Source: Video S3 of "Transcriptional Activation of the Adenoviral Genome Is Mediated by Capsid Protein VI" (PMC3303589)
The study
The authors ask how protein VI, which enters the cell with the adenovirus particle, relates to the cellular transcriptional repressor Daxx and to PML nuclear bodies (PML-NBs), dot-like nuclear structures where Daxx can reside.

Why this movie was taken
It is one of a set of microinjections of different protein VI versions. Live U2OS cells express Daxx-mCherry (left panel) and PML-GFP (middle panel); the right panel superimposes them (Daxx red, PML green). The blue and red in the left and middle panels appear to be a display scale for lowest and brightest pixels, though the paper does not say so. The left of the two cells is injected in the cytoplasm with recombinant VI-delta54, a protein VI lacking its N-terminal amphipathic helix; the right cell is an uninjected neighbour. Single confocal plane at the nuclear midsection, 20 s intervals, 10 frames before and 40 after injection; printed clock in min:s (-03:20 to 13:00). Imaging resumed about 1–2 min after injection. No scale bar.

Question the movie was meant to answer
Does injecting VI-delta54 affect the distribution of Daxx or the behaviour of PML bodies over time, compared with the neighbouring cell?

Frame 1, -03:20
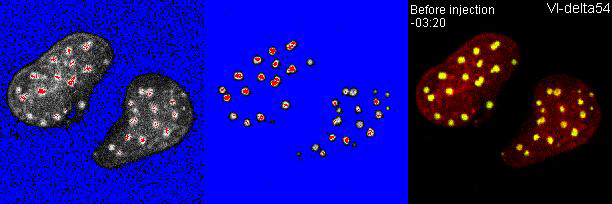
Both U2OS nuclei are in their resting state before injection, with Daxx concentrated in PML bodies and a second, dilute pool spread through the nucleoplasm. PML protein builds these bodies, and other work shows that SUMO-modified PML recruits Daxx through Daxx's SUMO-interacting motifs. That binding is reversible, so Daxx normally exchanges with the nucleoplasm, where it can act with ATRX on chromatin to repress genes, including incoming adenoviral genomes.

The frame fits this two-pool picture: Daxx-mCherry peaks at nearly every PML-GFP body and fills the rest of each nucleus faintly, with little detectable in the cytoplasm. PML-GFP shows almost no dispersed signal at this display scale. Each nucleus has roughly 15 to 20 bodies in this plane. Those in the left cell are mostly larger and brighter, perhaps reflecting higher expression, so each cell is best judged against its own baseline.

Protein VI helps adenovirus rupture the endosome through its amphipathic helix. VI-delta54 lacks that helix, and cytoplasmic injection bypasses entry, so the experiment asks whether the remaining protein can alter Daxx or PML bodies. Daxx could leave the bodies, or the nucleus, while PML remains assembled, or the bodies themselves could move, fuse or disperse. The uninjected neighbour controls for bleaching and spontaneous movement.

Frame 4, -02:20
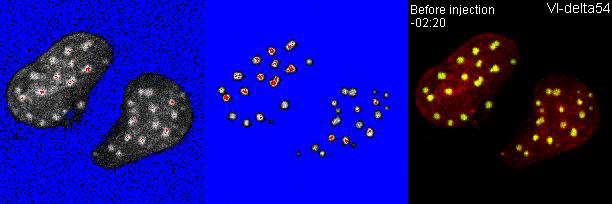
Both cells stay at their resting steady state: PML bodies keep their number and arrangement, and Daxx remains concentrated in them above a faint nucleoplasmic pool. Over this minute the bodies barely shift relative to one another and none visibly fuses, splits or disperses, as expected if surrounding chromatin confines them. Photobleaching studies show that Daxx exchanges at PML bodies much faster than most PML isoforms, so this constant pattern probably hides continuous Daxx turnover, with binding balancing release.

Daxx-mCherry peaks brighten slightly at -03:00, then dim by -02:20. PML-GFP follows a similar course, and both nuclei share it, without a clear rise in nucleoplasmic Daxx. That argues against Daxx release and fits slight focus drift, perhaps with some bleaching. After injection, Daxx loss should therefore be judged against both PML-GFP in the same cell and Daxx in the neighbour.

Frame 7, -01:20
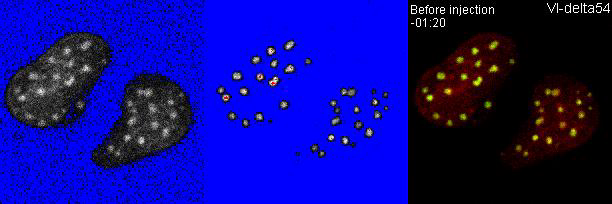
Both cells are still at their uninjected steady state, with Daxx bound at PML bodies and none of the bodies visibly fusing, splitting or dispersing. Daxx-mCherry nevertheless dims progressively in both nuclei, and its brightest peaks are gone by -01:20. The nucleoplasmic pool dims in step with the bodies, so Daxx stays about 2.5 times as concentrated in the bodies as around them in the left cell and about 3 times in the right. True release should raise the nucleoplasm and lower that ratio; neither happens in either cell. The binding balance is therefore unchanged. PML-GFP dips at -02:00, partly recovers at -01:40, then dips again, so focus drift accounts for much of the shared dimming. Some mCherry bleaching may add to it, because rapidly exchanging Daxx would then lose signal from both pools together.

One body at the inner margin of the left nucleus has less Daxx relative to PML than most others. A Daxx-poor cleft separates it from the main nucleoplasm, so it probably occupies a thin nuclear lobe or fold, although a body outside the nucleus cannot be excluded. This difference precedes injection and cannot be attributed to VI-delta54.

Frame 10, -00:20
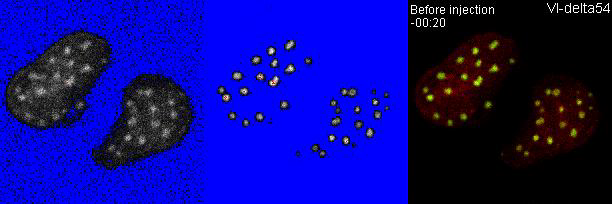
Both cells end the baseline with their PML bodies intact and Daxx still enriched in them. Individual bodies can be followed throughout this minute with almost no relative displacement and no fusion, splitting or loss, including the closely paired bodies in each nucleus. This fits PML assemblies held in place by surrounding chromatin while Daxx probably continues to exchange through them.

Daxx-mCherry and PML-GFP both dim in the two nuclei at -01:00, then partly recover by -00:20, and Daxx regains its brightest pixels at one body of the left nucleus at -00:40. Focus drift remains the likeliest cause. Since -03:20, Daxx has dimmed by about 40% in the bodies and the nucleoplasm alike, equally in both nuclei, so the partition between the two pools has held steady. That partition is a steadier baseline than brightness for judging the injection.

The body at the left nucleus's inner margin persists within faint Daxx signal beyond the cleft, favouring a nuclear lobe. Any VI-delta54 effect must therefore exceed these fluctuations and be absent from the neighbour.

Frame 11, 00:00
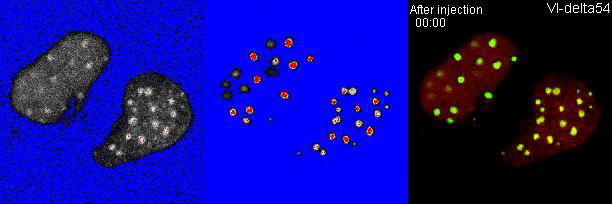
The injected cell has shifted Daxx from its PML bodies into the nucleoplasm. Its well-focused PML bodies remain compact and have brightened in PML-GFP, yet their Daxx falls from about 2.4 to 1.7 times the nucleoplasmic level, while the nucleoplasm between them becomes brighter and loses its uneven texture. The neighbour has regained Daxx and PML together and keeps its bodies at about 2.7 times, so bleaching or a field-wide focus change does not explain the shift. Daxx stays nuclear, with no obvious cytoplasmic rise.

About six other bodies in the injected nucleus are now faint and blurred in PML-GFP. Several bodies have also shifted relative to one another, and the nuclear section is about 12% smaller than before injection while the neighbour's is unchanged. The needle or the injected fluid therefore probably deformed, tilted or shrank the nucleus and put these bodies out of plane; partial PML loss cannot be excluded.

The shift arose during the unrecorded 1–2 minutes. VI-delta54 is small enough to enter through nuclear pores and may bind Daxx, favouring its release from PML, but injection stress alone remains possible without a mock-injected cell.

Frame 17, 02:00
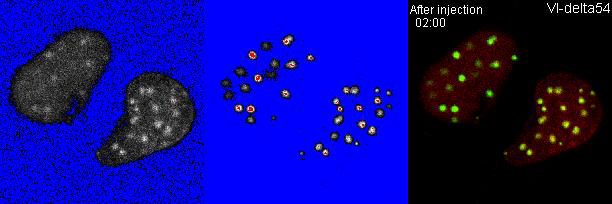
The injected cell reaches its lowest Daxx occupancy at the PML bodies early in this interval, and the release then stops and starts to reverse slowly. The well-focused bodies bottom out near 1.6 times the nucleoplasmic level at 00:40, while their PML-GFP stays strong, and return to about 1.8–1.9 times by 01:40–02:00. The neighbour's bodies stay Daxx-rich throughout, at 2.5–2.7 times. Because Daxx exchanges quickly, a change in its binding could establish this partial occupancy before imaging resumed; competition by VI-delta54 is one candidate, injection stress another. Both nuclei dim in both markers at 02:00, so that step is not further Daxx loss.

PML bodies in the injected nucleus also keep shifting relative to one another, nearly three times as far as the neighbour's: two bright bodies near its lower end draw closer without fusing, and a faint one near the opposite end moves away from its bright partner. The neighbour's pattern mostly drifts as a unit. The injected nucleus may still be relaxing after needle strain, or its bodies may be less constrained. The faint bodies persist and some strengthen briefly at 01:20, favouring an out-of-plane position over ongoing PML disassembly.

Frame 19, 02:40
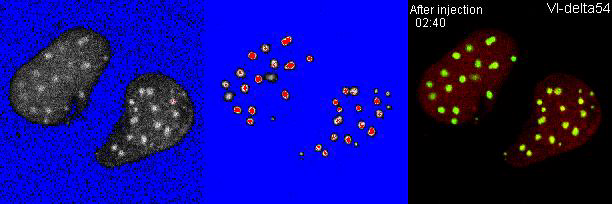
The injected cell has kept its PML bodies, and they still hold some Daxx. Nearly all the bodies that were faint after injection regain compact PML-GFP signal by 02:40, in their former places, with weak Daxx peaks appearing at most of them. Reassembling so many bodies within 40 s, each at its old site, is unlikely. More likely the nucleus or the focal plane shifted, so this weakens the possibility of early PML loss.

The neighbour brightens in PML too, so part of the change is field-wide, and returning Daxx peaks need not mean rebinding. Even so, the injected cell's bodies carry less Daxx relative to PML than the neighbour's, above a brighter nucleoplasm. That still fits partial release, probably by competition for Daxx binding, although PML-GFP at the top of its display range prevents an exact ratio.

The two lower bodies I described as drawing closer have separated slightly again, which favours local jiggling or nuclear relaxation over fusion.

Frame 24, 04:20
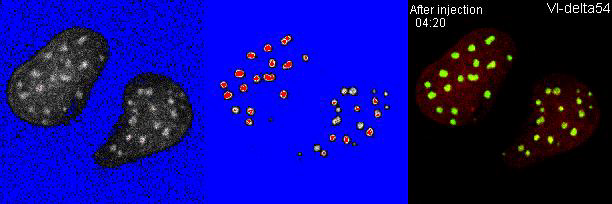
The injected cell is returning Daxx from the nucleoplasm to its PML bodies, so the early displacement is reversing. At the bodies that were in focus from the start of this recovery, Daxx rises from about 2.1 to 2.4 times the nucleoplasmic level by 04:20, even though their PML-GFP becomes slightly weaker. Focus alone does not explain that rise, and the neighbour's bodies stay at 2.7–2.8 times. The nucleoplasm also regains some of its uneven texture.

Other bodies add an optical component. The last clearly faint body becomes a bright, elongated pair by 03:20, and PML and Daxx rise together there, as expected if these bodies settled further into the focal plane. The nuclear section regains its pre-injection size by about 03:00, and the faint body that had moved away from its bright partner is back at its original spacing, which fits recovery from a passing deformation. The neighbour meanwhile dims modestly in both markers.

Daxx is probably rebinding PML as injection stress subsides or as VI-delta54 spreads and dilutes; the frames report the return, not its cause. The bodies show no fusion or dispersal.

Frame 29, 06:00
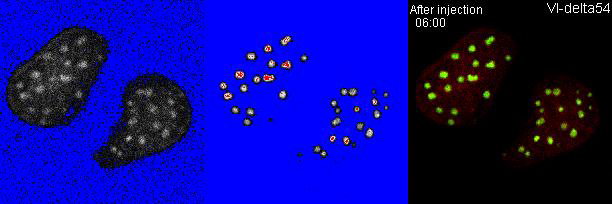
The injected cell continues to move Daxx back to its PML bodies and has now restored the pre-injection partition. Daxx at its bodies climbs to roughly 2.6 times the nucleoplasmic level by 06:00, close to the neighbour's, which barely changes. Absolute Daxx brightness does not show this well, because both markers dim modestly in both nuclei by 06:00; the sign is that the injected nucleoplasm loses about 30% against 20% in the neighbour, while PML-GFP at the bodies does not increase. Enriched Daxx is weakest at the bodies along the nucleus's lower edge, where PML-GFP is also weaker than at the central bodies.

Daxx displaced soon after injection has therefore probably rebound PML within about six minutes. That is slow next to Daxx's own rapid exchange, so the return probably follows a gradual change in binding conditions, such as fading injection stress or loss of competition from VI-delta54, rather than the time Daxx needs to find a body.

The injected cell's bodies now move little relative to one another and remain separate and compact, so their larger early shifts fit nuclear strain after the needle rather than a lasting freedom of movement.

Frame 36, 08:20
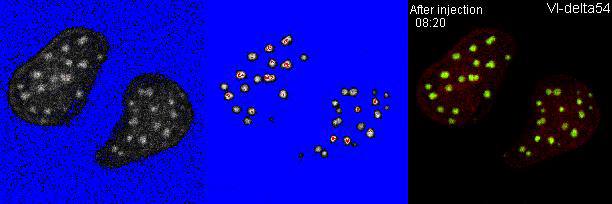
The injected cell now concentrates Daxx in its PML bodies beyond the pre-injection level. Body Daxx rises from about 2.6 to 3.3 times the nucleoplasmic level by 08:20, against about 2.4–2.8 before injection, and the rise appears at nearly all bodies. The neighbour stays between about 2.7 and 3.0. Daxx and PML brighten together around 06:40, dip by 07:20 and partly recover in both nuclei, so these swings most likely reflect focus, but the shift between the Daxx pools continues through them.

By 08:20 Daxx again reaches its brightest pixels at the central pair of bodies, although their PML-GFP is weaker than at 06:40, so the bodies hold more Daxx without visibly gaining PML. The injected nucleoplasm, clearly brighter than the neighbour's soon after injection, now matches it. Simple recovery from displacement would stop at the old partition; the overshoot suggests that Daxx now binds PML more strongly, or that its nucleoplasmic binding sites hold less. Other work shows that phosphorylation of Daxx's SUMO-interacting motif strengthens its binding to SUMO-modified PML [PMC12295420], but nothing here reports that change.

The bodies in both nuclei keep their arrangement without fusing or dispersing, so the PML scaffold appears stable more than eight minutes after injection.

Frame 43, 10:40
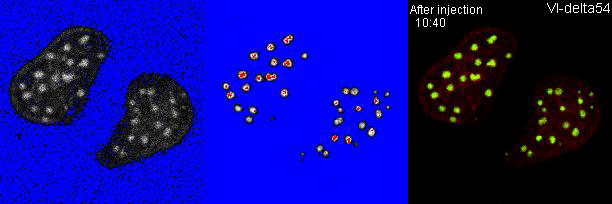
The injected cell keeps enriching its PML bodies in Daxx while its nucleoplasm empties, so more than ten minutes after injection VI-delta54 shows the opposite of sustained displacement. Body Daxx climbs from about 3.3 to 4 times the nucleoplasmic level by 10:40, and about 30% of the Daxx in the nuclear section now lies in body peaks, compared with 18% before injection. The neighbour stays near 3 times and 22–23%. The peaks sharpen from about 09:20 even at the weaker bodies along the lower edge. PML-GFP rises in both nuclei, peaks around 10:00 and then eases, so focus contributes to the brightness, but it does not explain a partition that changes in only one nucleus.

Daxx probably binds PML more tightly than before, or has lost other nucleoplasmic partners, as a late response to injection stress or to VI-delta54; the movie does not distinguish these. Daxx does not appear in the cytoplasm, so export does not explain the emptier nucleoplasm.

The bodies in both nuclei remain separate and keep their relative positions, so the PML scaffold is still intact. A small Daxx focus near the injected nucleus's cleft, present since before injection, still has no PML-GFP partner, so Daxx can also gather at a site without detectable PML, perhaps on chromatin.

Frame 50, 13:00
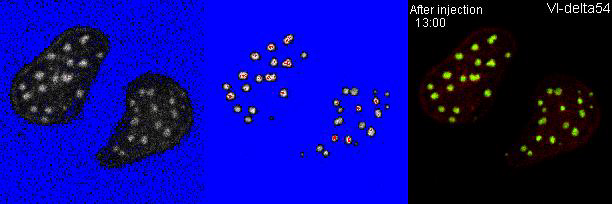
The injected cell ends the recording with Daxx more concentrated at intact PML bodies than before injection. From about 11:00 the shift levels off: body Daxx fluctuates around 4–4.6 times the nucleoplasmic level, and about 32% of the nuclear section's Daxx lies in body peaks, against roughly 2.5 times and 18% before injection. The neighbour ends near 3 times and 23%, little changed. Both markers dim together in both nuclei around 11:20, recover by 12:00, and dip and recover again by 13:00, most likely because of focus. As in the neighbour, the bodies keep their positions without fusing or splitting.

The response therefore had two phases: an early shift of Daxx out of the bodies into the nucleoplasm, then a slow return that overshot. Nuclear Daxx ends at the same level relative to the neighbour as before injection, about 1.4 times, so Daxx redistributed inside the nucleus and was not measurably exported. Without its amphipathic helix, protein VI may be unable to expel Daxx, or too little may have reached its target; delivery is not visible here. Whether VI-delta54 or injection stress drove the two phases requires mock injection.

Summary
PML builds the nuclear bodies. Daxx is concentrated in them above a dilute nucleoplasmic pool and exchanges between the two. From -03:20 to -00:20 both cells keep this partition, with body Daxx about 2.5–3 times the nucleoplasmic level, although both markers dim together, mainly through focus drift.

When imaging resumes at 00:00, the injected nucleus has moved Daxx into its nucleoplasm. Even well-focused bodies with strong PML-GFP fall to 1.7 times, and to 1.6 at 00:40. Other bodies are blurred and the nuclear section is about 12% smaller, so the injection probably deformed the nucleus as well. The neighbour's bodies stay Daxx-rich.

Daxx then returns steadily to the bodies. The old partition is restored by about 05:00–06:00, but the shift continues, to 3.3 times at 08:20 and about 4–4.6 times from 11:00. The neighbour stays near 3. PML bodies neither fuse nor disperse.

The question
The movie shows a two-phase redistribution of Daxx inside the injected nucleus, but no lasting displacement and no visible export to the cytoplasm. Nuclear Daxx stays about 1.4 times the neighbour's, before injection and at 13:00. The PML bodies persist; they shift relative to one another early on, then move little.

The companion movies give the contrast. After injection of full-length protein VI or its VI-M1 variant, most Daxx leaves the nuclear section within 13 minutes (about 85% and 75% lost) and a Daxx haze spreads around the nucleus from about 04:40. Here the injected nucleus loses about 40%, no more than its own neighbour, which fits bleaching or focus. Losing the helix therefore appears to abolish Daxx exit, either because the helix is needed for it or because less active protein arrived.

Neither companion cell shows the early drop in body occupancy, so that drop is not an inevitable result of injection. One cell per protein, unseen delivery, the unrecorded 1–2 minutes and no mock injection leave open whether VI-delta54 or stress caused it.

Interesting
1. Daxx overshoots: its share of nuclear signal in body peaks is 18% before injection, 2–3% at 00:00 (exaggerated by blurred bodies) and 32% at the end, while the neighbour stays at 19–23%. The overshoot is fairly certain; its cause is not. Stronger SUMO binding by Daxx, known to follow phosphorylation of its SUMO-interacting motif [PMC12295420], is one guess. Photobleaching recovery of Daxx at 00:00 and 13:00, with mock injection, would test it.

2. The injected nucleus keeps a changed PML-body layout. Three bodies along its lower edge form a shallow row at -00:20 but a tighter triangle from 00:00 to 13:00, while another pair returns to its original spacing by 03:20. Recovery was therefore only partial. Lasting chromatin deformation or a tilt could explain it. Its cleft also stays wide until about 02:40 and is narrower by 06:00. Z-stacks with labelled chromatin and lamin would test both.

3. A small Daxx focus beside the cleft has no detectable PML throughout, and a tiny PML dot nearby shows little Daxx. The Daxx focus is clear; its identity is not. It may mark chromatin bound by ATRX and Daxx. Imaging ATRX and endogenous PML would test this.

